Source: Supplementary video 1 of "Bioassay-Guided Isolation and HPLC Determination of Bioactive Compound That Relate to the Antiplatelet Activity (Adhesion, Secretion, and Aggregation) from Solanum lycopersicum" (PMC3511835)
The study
The authors separate tomato extracts into fractions, and test extracts and the compound adenosine on human platelets, including platelet adhesion and thrombus formation in flowing whole blood.

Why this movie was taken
It is one of three flow conditions (saline control, tomato aqueous extract 1 mg/mL, adenosine 114 µM); this one should be adenosine. Citrated human whole blood from healthy volunteers was preincubated with the treatment for 1 h, then perfused through a collagen-coated, BSA-blocked BioFlux microfluidic channel at a wall shear rate of 1000 s⁻¹ for 10 min. Calcein-AM (4 µM) was added to make platelets visible by fluorescence. Single grayscale view from the middle of the channel, inverted microscope, CCD camera, stated recording rate 30 frames per min. Field stated as 237,900 µm². No clock or scale bar is visible in the two frames seen; the exact time span of the file is not stated.

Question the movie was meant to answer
How much do platelets adhere and form aggregates on the collagen surface during flow, and how does this change over time?

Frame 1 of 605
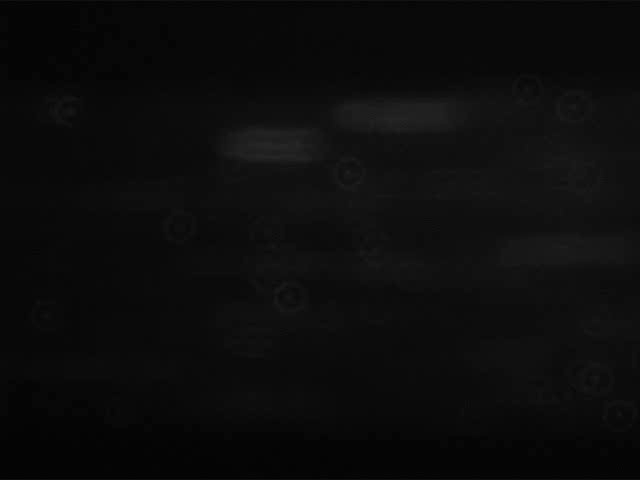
Human platelets in whole blood are being driven over immobilised collagen, a stand-in for the matrix exposed when an artery is injured. At about 1000 s⁻¹, red cells push platelets toward the wall. From other work, von Willebrand factor bound to collagen catches them through GPIb, GPVI then signals activation, and α2β1 and αIIbβ3 hold them firmly. Released ADP and thromboxane recruit further platelets, which fibrinogen and von Willebrand factor bridge into aggregates. Adenosine, the probable treatment here, raises platelet cAMP and restrains aggregation largely through A2A receptors [PMC4231063, which used higher doses]. The test is therefore whether platelets can still attach and build thrombi; citrate also lowers free calcium.

At this moment blood is already flowing, and the collagen carries no recognisable aggregate. Calcein-loaded cells smear into streaks along the flow, so they are passing rather than held; the brightest may be leukocytes, which also take up calcein. The scattered faint rings with central dots are not smeared, so they are stationary. At nearly 30 µm across they are far larger than a platelet, so they are out-of-focus spots, probably a few early adherent platelets. Defocus would hide dimmer ones, so the surface cannot be called bare.

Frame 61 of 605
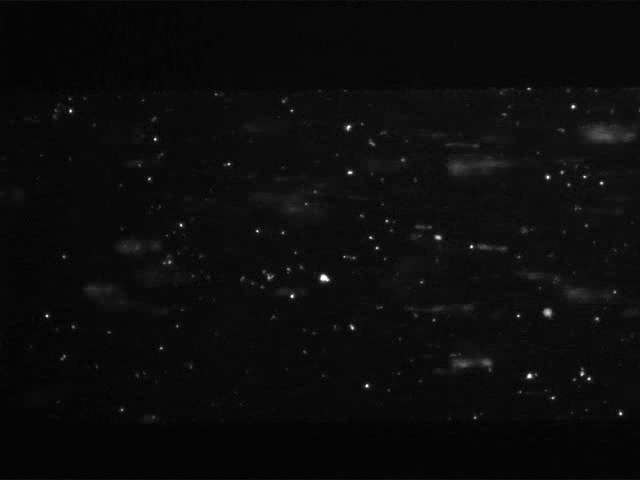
Platelets are attaching to the collagen quickly, mostly as single cells, and are not yet building thrombi. The first appearance of sharp dots is a focus correction: the rings of frame 1 become fixed dots within a few frames, so those cells were already attached. Genuine arrivals follow. Once in focus, held spots rise from about 130 to just over 200, with roughly five gained for each one lost. Most dots stay fixed against the flow, which implies firm integrin-mediated holding rather than brief GPIb tethering alone.

Binding and detachment still compete. A small bright cluster sticks near one side wall, shifts slightly, then loses part of itself and leaves a compact spot. The brightest new body in mid-channel, roughly 10 µm across, could be a leukocyte or a small aggregate. Most dots remain separate, without growing into mounds. That fits adenosine limiting secondary recruitment through cAMP while first attachment proceeds, but early adhesion without treatment, or in citrated blood, could look similar.

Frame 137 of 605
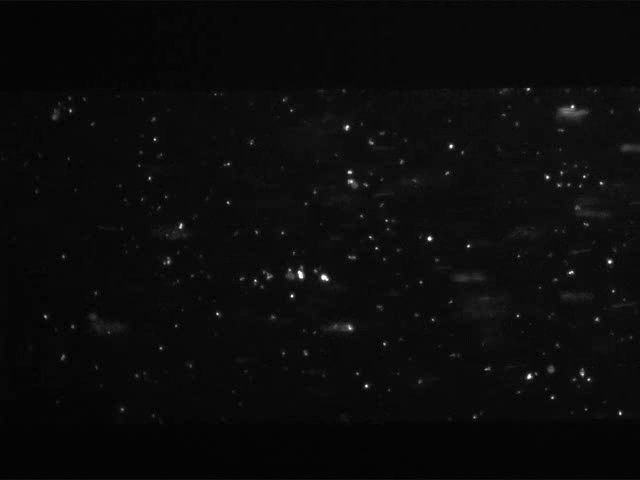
Platelet attachment is still outpacing detachment, now more slowly, and adherent cells still sit mostly apart. Held spots rise by about a fifth, from just over 200 to about 250. Most platelets present earlier remain in place under flow, so their bonds hold, while scattered newcomers settle and stay, including a few that fill gaps in an existing loose group.

Local build-up appears at two places. Beside the bright mid-channel body, two more bright bodies arrive early in the interval and persist without growing much. Elsewhere, a bright body lodges against a platelet that was already attached and also stays. These are hints of recruitment near cells already attached, through released ADP or thromboxane or locally slowed flow, but captured leukocytes or preformed aggregates could look the same.

One bright cell creeps roughly 8 µm along the flow axis, then stops, as expected when brief tethers, probably GPIb-von Willebrand factor, give way to integrin-mediated arrest. Larger round bodies are held less well: one stays for a while, creeping slightly, then leaves, consistent with a leukocyte that tethers transiently. Attachment with little growth still fits raised cAMP restraining aggregation, but untreated blood is needed to show that.

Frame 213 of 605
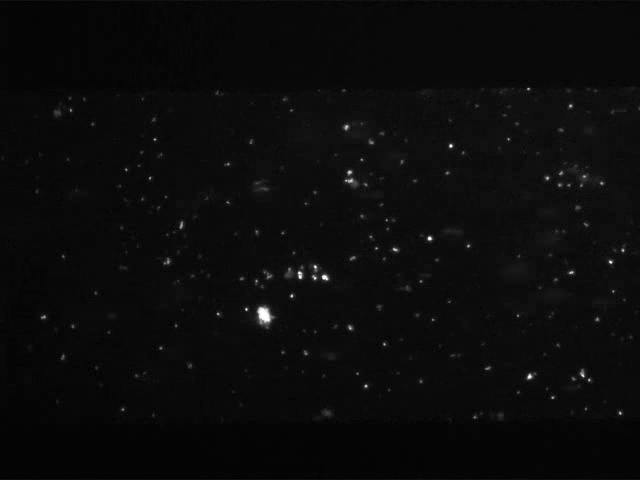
The collagen captures a large cell mass whole, while gains and losses of single platelets now nearly balance. Late in the interval a very bright body passes along the wall in jumps of roughly 110 µm between views, makes one shorter step of about 40 µm, and stops. It is about 20-25 µm long, glare included. Its platelets did not accumulate there one by one; a preformed aggregate or a platelet-leukocyte clump arrived from the blood and was braked. A single leukocyte is less likely at this size. The place was not empty: the mass comes to rest against a dim cell that was already attached, which may have helped catch it.

The mid-channel row shows slower recruitment. Small cells enter the gap between two bright bodies, stay, and are joined by others. This strengthens the earlier hint that attached cells promote nearby capture, through released ADP, thromboxane or disturbed flow.

Elsewhere most platelets remain fixed and separate, and the number held stays near 250 instead of continuing to climb. That is still compatible with cAMP-limited aggregation. The new mass should not be read as thrombus growth on collagen.

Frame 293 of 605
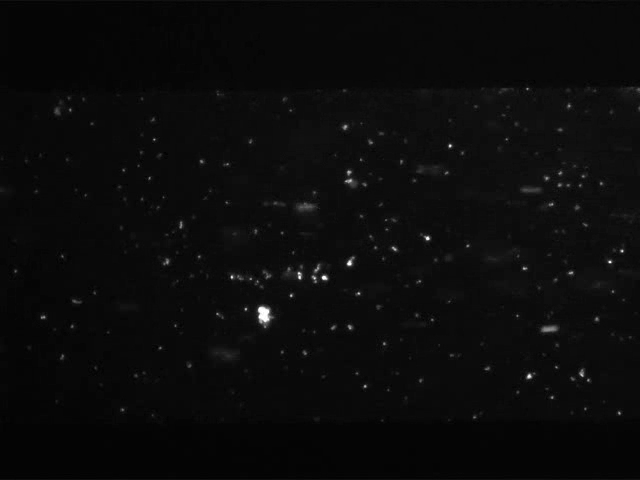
The adherent layer changes little in number, because platelets leave almost as often as they arrive, and no attached group grows into a thrombus. The large captured mass stays in place without enlarging. Its lobed outline fits a clump of several cells, supporting arrival as a preformed aggregate and making a single leukocyte still less likely. It is not acting as a strong seed, perhaps because its platelets release little ADP or thromboxane, or because raised cAMP blunts the response of passing ones.

The mid-channel row does recruit: small cells join the end farther from its brightest bodies and lengthen it along the flow axis. Near its other end, an elongated body roughly 10 µm long attaches early in the interval against a cell already there and then holds without growing, so it too was probably caught whole. A few single platelets settle elsewhere, and most earlier ones remain.

Large calcein-loaded cells, probably leukocytes or aggregates, still pass as streaks without arresting, so delivery continues and capture is selective. Limited growth fits adenosine, but citrate could contribute.

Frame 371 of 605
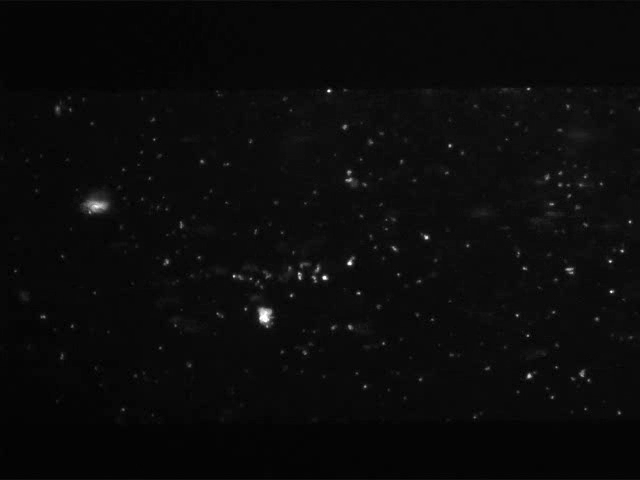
Blood over the collagen appears to be slowing, and large cell clumps cross without sticking while the adherent layer barely grows. Three very bright bodies, roughly 25-35 µm across with glare, cross one after another on separate lines; the last is leaving now. Each advances in similar steps from view to view, about 150 µm for the first and nearer 120 µm for the last, without pausing, so they look carried rather than tethered. Passing cells also smear less than earlier while attached ones have not brightened, which fits weaker flow better than longer exposure. Free cells at 1000 s⁻¹ should cross far too fast to be seen twice, so local flow is probably well below nominal. The clumps are probably platelet or platelet-leukocyte aggregates formed upstream or before perfusion, and slow passage makes them easier to see.

One cell of about 10 µm, probably a leukocyte, behaves differently. It travels about 300 µm beside a side wall in uneven steps of nought to nearly 40 µm, halting for a while beside a fixed cell. Such stop-and-go movement suggests rolling on short-lived bonds, perhaps P-selectin on platelets, helped by slow flow at the edge.

The captured mass stays anchored without growing and the row gains little. Platelets hold on without building thrombi, as adenosine predicts, but weaker flow also means fewer platelets delivered.

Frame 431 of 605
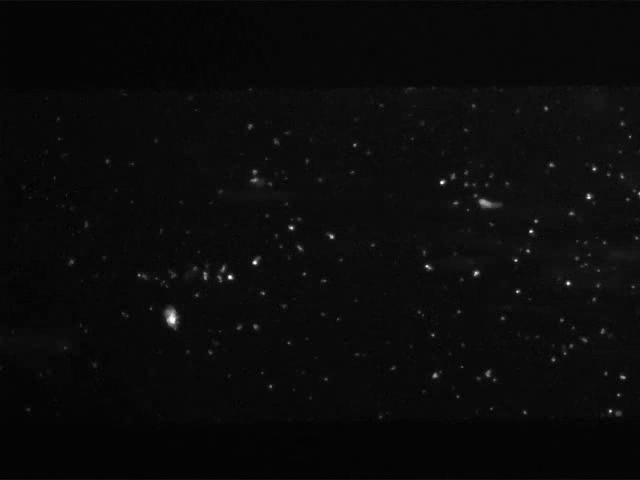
Blood flow falls to its weakest and then abruptly recovers, yet the collagen catches few cells throughout. Midway through the interval several large clumps cross together in steps of roughly 90-100 µm between views, almost unsmeared. Then no bright clump is in view, and shortly afterwards cells streak past again in long lines. Attached cells keep nearly the same brightness through this change, so flow rather than exposure changed, probably because perfusion was restored. Platelet aggregates or platelet-leukocyte clumps remain the likeliest identity of the large bodies, and even slow passage did not let them bind. Another, roughly 20 µm long, is over the surface now, too recent to call attached.

The cell rolling beside the side wall creeps about another 100 µm, nearly halts beside a fixed platelet, moves on, and can no longer be followed when flow returns. A few bright single cells attach; one settles beside the loose group, and others lodge beside or on dim platelets. That fits weak recruitment, but chance is possible. The captured mass has not grown.

The joint displacement of every fixed cell is a field shift, not detachment, so cells in the newly exposed strip are not new arrivals. There too, platelets lie mostly singly or in loose groups. Platelets held on when flow recovered, so their bonds are firm.

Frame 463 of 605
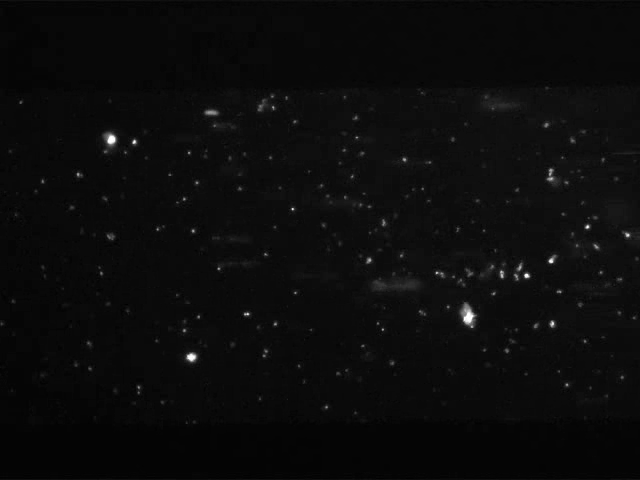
Platelets are still recruiting one another only in small steps, now under faster flow. Early in the interval, one adherent pair near the edge of the view gains one or two cells and becomes a tight knot of three or four. The knot then holds until it leaves the view, while neighbouring platelets stay single. This is the clearest platelet-sized recruitment so far, probably through released ADP or thromboxane and fibrinogen bridging, so any adenosine restraint is partial.

Cells and clumps pass in several long streaks at once, yet none lodges among the cells that can be followed. The body over the surface in the last note is gone almost immediately, so it was passing. The captured mass and mid-channel row remain held without obvious growth; the renewed flow neither strips them nor visibly feeds them.

The field then moves about 300 µm along the channel. Two bright, compact bodies of roughly 10 µm in a stretch not seen before could be leukocytes or small aggregates, and their arrival times are unknown. Around them, platelets again lie mostly apart, so sparse adhesion extends there too.

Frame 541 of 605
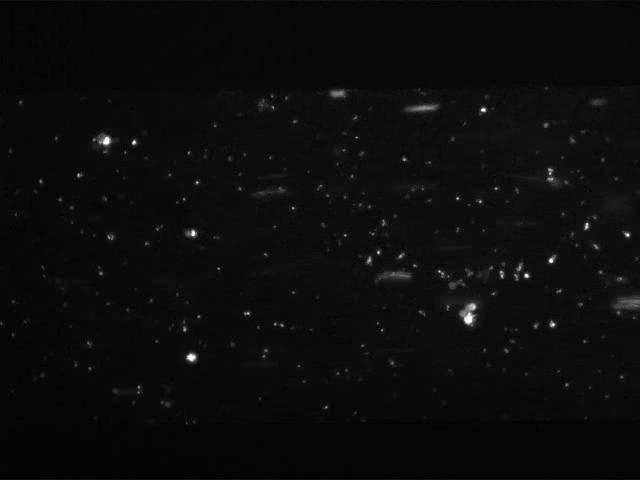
Attached cells are acting as capture sites on a small scale, while the large mass rearranges rather than grows. Its upper part broadens and then separates into rounded lobes beside its bright core, but its total area stays the same. Redistribution or loosening of its own cells therefore explains the change better than new cells joining, and it still does not seed a thrombus.

The bright body in the recently exposed region gains a fringe of smaller cells early on and keeps it, which fits platelets binding to an adherent leukocyte or small aggregate. Late in the interval a roughly 10 µm body appears to be braked before capture: bodies on one line advance in shrinking steps, and the last stops at a lone platelet and stays. A dim round body, possibly a leukocyte, settles beside the mid-channel row after the middle of the interval and is still there.

P-selectin on activated platelets could hold leukocytes, while fibrinogen could bridge platelets. Most streaking clumps still pass, and most platelets remain separate. Any adenosine restraint therefore looks partial, and the untreated control is needed to measure it.

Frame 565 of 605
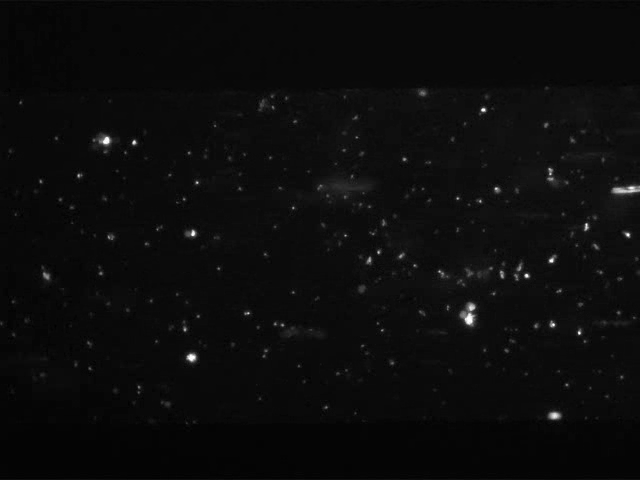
Several cells are being braked at the wall and then arrested, while most large clumps still wash past. A body arrives far downstream, creeps a few micrometres and holds beside small attached cells. Another shifts about 13 µm along the flow, slowing until it reaches a platelet that was already attached. That is what brief GPIb tethers giving way to integrin bonds would produce. A single bright cell attaches without creeping. The dim round body, possibly a leukocyte, leaves the mid-channel row almost at once; a body like it then appears downstream, slows over the next views and stops roughly 90 µm away, so the same cell was probably released and caught again.

Several streaks reappear on their own lines, each displaced by roughly 200 µm between views, which fits carriage by flow. Two bodies move less beside one side wall but differ from each other: one keeps advancing by about 70-80 µm a view, while the other slows from about 50 to 25 µm as it reaches a bright attached cell. Slow flow at the edge would not by itself explain that braking, so brief bonds probably contribute. A body beside the opposite wall also advances about 50 µm.

The captured mass keeps its lobes without clear growth, so capture continues without thrombus build-up, still compatible with adenosine restraint.

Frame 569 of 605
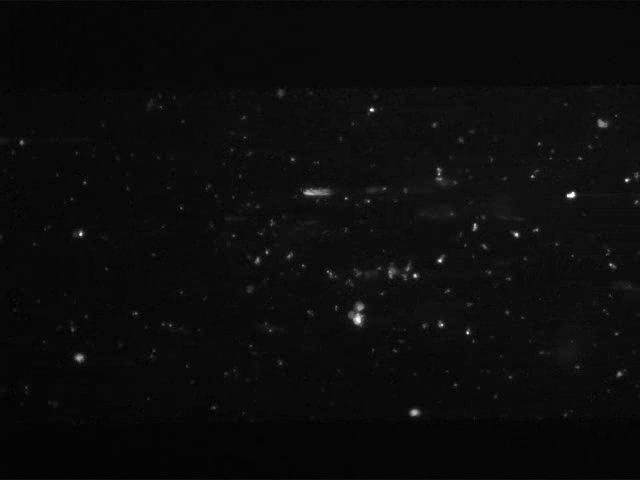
Most attached cells keep their grip over this short interval, while two bodies beside opposite side walls continue to move. The field shifts by rather more than 100 µm along the channel, and the captured mass, its lobes and most platelets shift together, so the view moved and they stayed bound. Against these fixed cells, both wall bodies advance the same way by roughly 25-30 µm. Such similar steps at opposite walls fit slow flow near the channel edges; leukocyte rolling through short-lived bonds remains possible.

The mid-channel row gains a little: one slender member becomes broader, as if a dim cell has lodged beside it, though whether it will stay is unclear. The dim round body that stopped earlier, possibly a leukocyte, is still held. Streaking clumps pass without sticking.

The shift brings back a stretch of collagen seen earlier in the movie. Cells there again lie mostly apart, but it now holds two brighter bodies of about 10 µm, small aggregates or leukocytes, that were absent before, so they were captured while the stretch was out of view. Sparse adhesion with a few such captures still fits partial adenosine restraint.

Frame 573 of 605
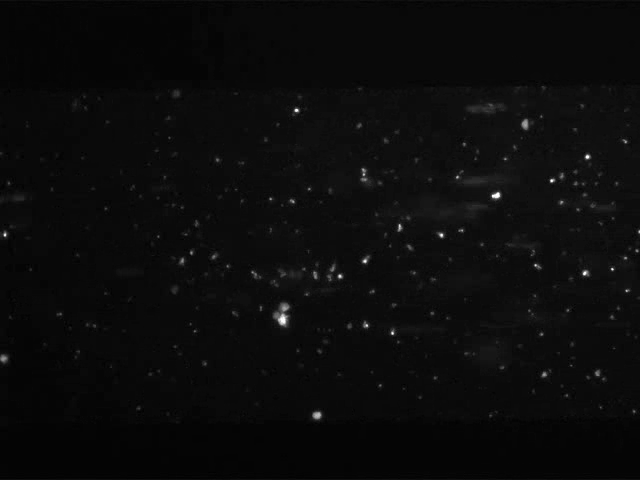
Platelets keep their grip on the collagen, while two round bodies beside opposite side walls still travel slowly. As the view shifts about 70-80 µm, the captured mass and its lobes, the dim round body and nearly all attached platelets shift together. Relative to them, the wall bodies advance another 20-30 µm in the same direction. They stay sharp while mid-channel clumps streak, so they move far more slowly. Their size and repeated advance suggest leukocytes, either carried in slow flow or rolling on brief bonds, perhaps P-selectin on platelets.

The mid-channel row's broadened member is slender again, so the dim cell that seemed to lodge there did not hold. Another compact body near a side wall changes outline and shifts only about 3 µm the same way, as if loosely attached and turning.

The view is now back almost where the movie began, and the strip that returns shows the loose group of platelets followed earlier, still in place and still not a thrombus, among single platelets. Long-lasting attachment without stable growth still fits partial adenosine restraint.

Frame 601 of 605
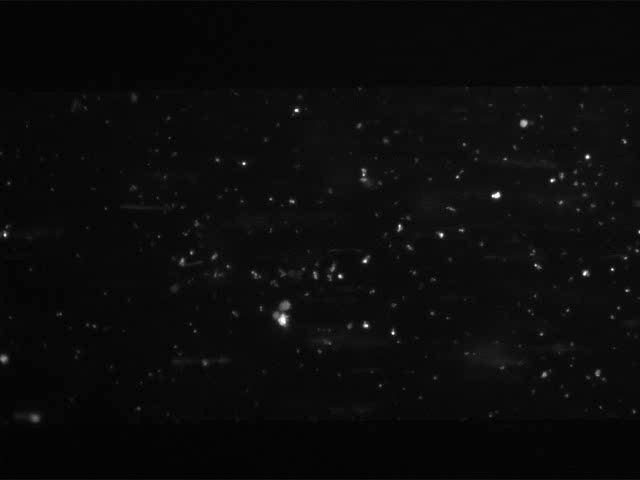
Platelet capture continues one cell at a time up to the end of the movie, without thrombus growth. A slender body about 7 µm long attaches in mid-channel early on and holds, and a bright cell later lodges on or beside a dim platelet and is still there in the last view. The captured mass, the mid-channel row and nearly all other attached cells keep their places. With the view back near its starting place, about four in five of the platelets bound near the beginning can still be found, so adhesion is durable even where growth fails.

The two wall bodies now behave differently. One creeps about 40 µm downstream in uneven steps, from almost nothing to nearly 20 µm, as a leukocyte rolling on brief bonds might. Opposite, the other speeds up, moving about 90 µm in two steps and smearing, and then cannot be told apart with certainty from similar bodies passing there. One pauses while the other accelerates, so steady flow at the edges does not explain both.

The final stretch repeats one image, with even the streaks frozen, so it adds no evidence of holding. Firm adhesion with little build-up fits partial adenosine restraint, but only the saline control can separate that from citrate or donor effects.

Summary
Blood flow drives platelets to the collagen wall. From other work, von Willebrand factor and GPIb slow them, collagen signalling through GPVI activates integrins, and released ADP and thromboxane recruit more. Adenosine, the probable treatment, raises cAMP through A2A receptors [PMC4231063] and should restrain recruitment. Times are frame numbers because the file holds each recorded image for about four or five frames (roughly 130 distinct images), so frames cannot be turned into minutes. Lengths carry about 20% uncertainty.

At frame 1, out-of-focus rings mark platelets already attached. Held spots then rise quickly, from about 130 (frame 21) to 210 (61) and 250 (137), and level off, with arrivals nearly balanced by losses until about 407. A mid-channel row recruits locally, and a large mass is braked and caught whole just before 213. Passing cells then smear less and clumps advance in smaller steps, until long streaks return at about 425, so perfusion probably weakened and recovered. A small knot forms by 463. The mass separates into lobes by 541 without gaining area. At 601, near the starting view, most cells remain separate.

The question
The movie answers partly. Platelets adhere early, mostly singly, and firmly: about four in five of those bound near the start are still found at the end. Aggregates stay few and small (frames 61, 213, 431, 601). Local growth is limited to the row, a knot of three or four cells (by 463) and scattered captures beside attached cells. The mass arrived whole, so it is not growth on collagen.

The paper's two other movies give contrast. At one brightness threshold, late coverage is under 3% here and about 17% and 35% there, with large aggregates in both. One of them has far fewer attached platelets than this movie at frame 60 yet still builds large aggregates, so this movie lacks growth rather than attached seeds. That is what restraint of secondary recruitment predicts. Which movie is saline is not marked, exposure may differ, and weakened flow would cut delivery, so adenosine remains the likely but unproven cause.

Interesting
1. Large clumps cross the collagen on separate lines in steady steps (297–417), and most do not stick. They could be platelet-leukocyte aggregates formed during the 1 h preincubation. I am fairly sure the largest are multicellular, unsure of their composition. They move far more slowly than free cells should at 1000 s⁻¹, so flow was probably below nominal. Test with CD41 and CD45 labelling, flow cytometry before perfusion, and tracer beads for actual shear.

2. Single cells creep beside the side walls with pauses (297–417, 549–601), some slowing at attached cells, as leukocytes rolling on P-selectin might. Uneven stepping is clear; the identity and bonds are guesses. Test with CD45 and nuclear labels, and P-selectin or PSGL-1 blockade.

3. The mid-channel row follows the flow axis and slowly gains cells (213–293), and several bodies stop at cells already attached. This could reflect chemical recruitment, disturbed flow, or an underlying collagen fibre. Confidence in the cause is low. Image the collagen, then compare P2Y12 blockade, aspirin and different shear rates.

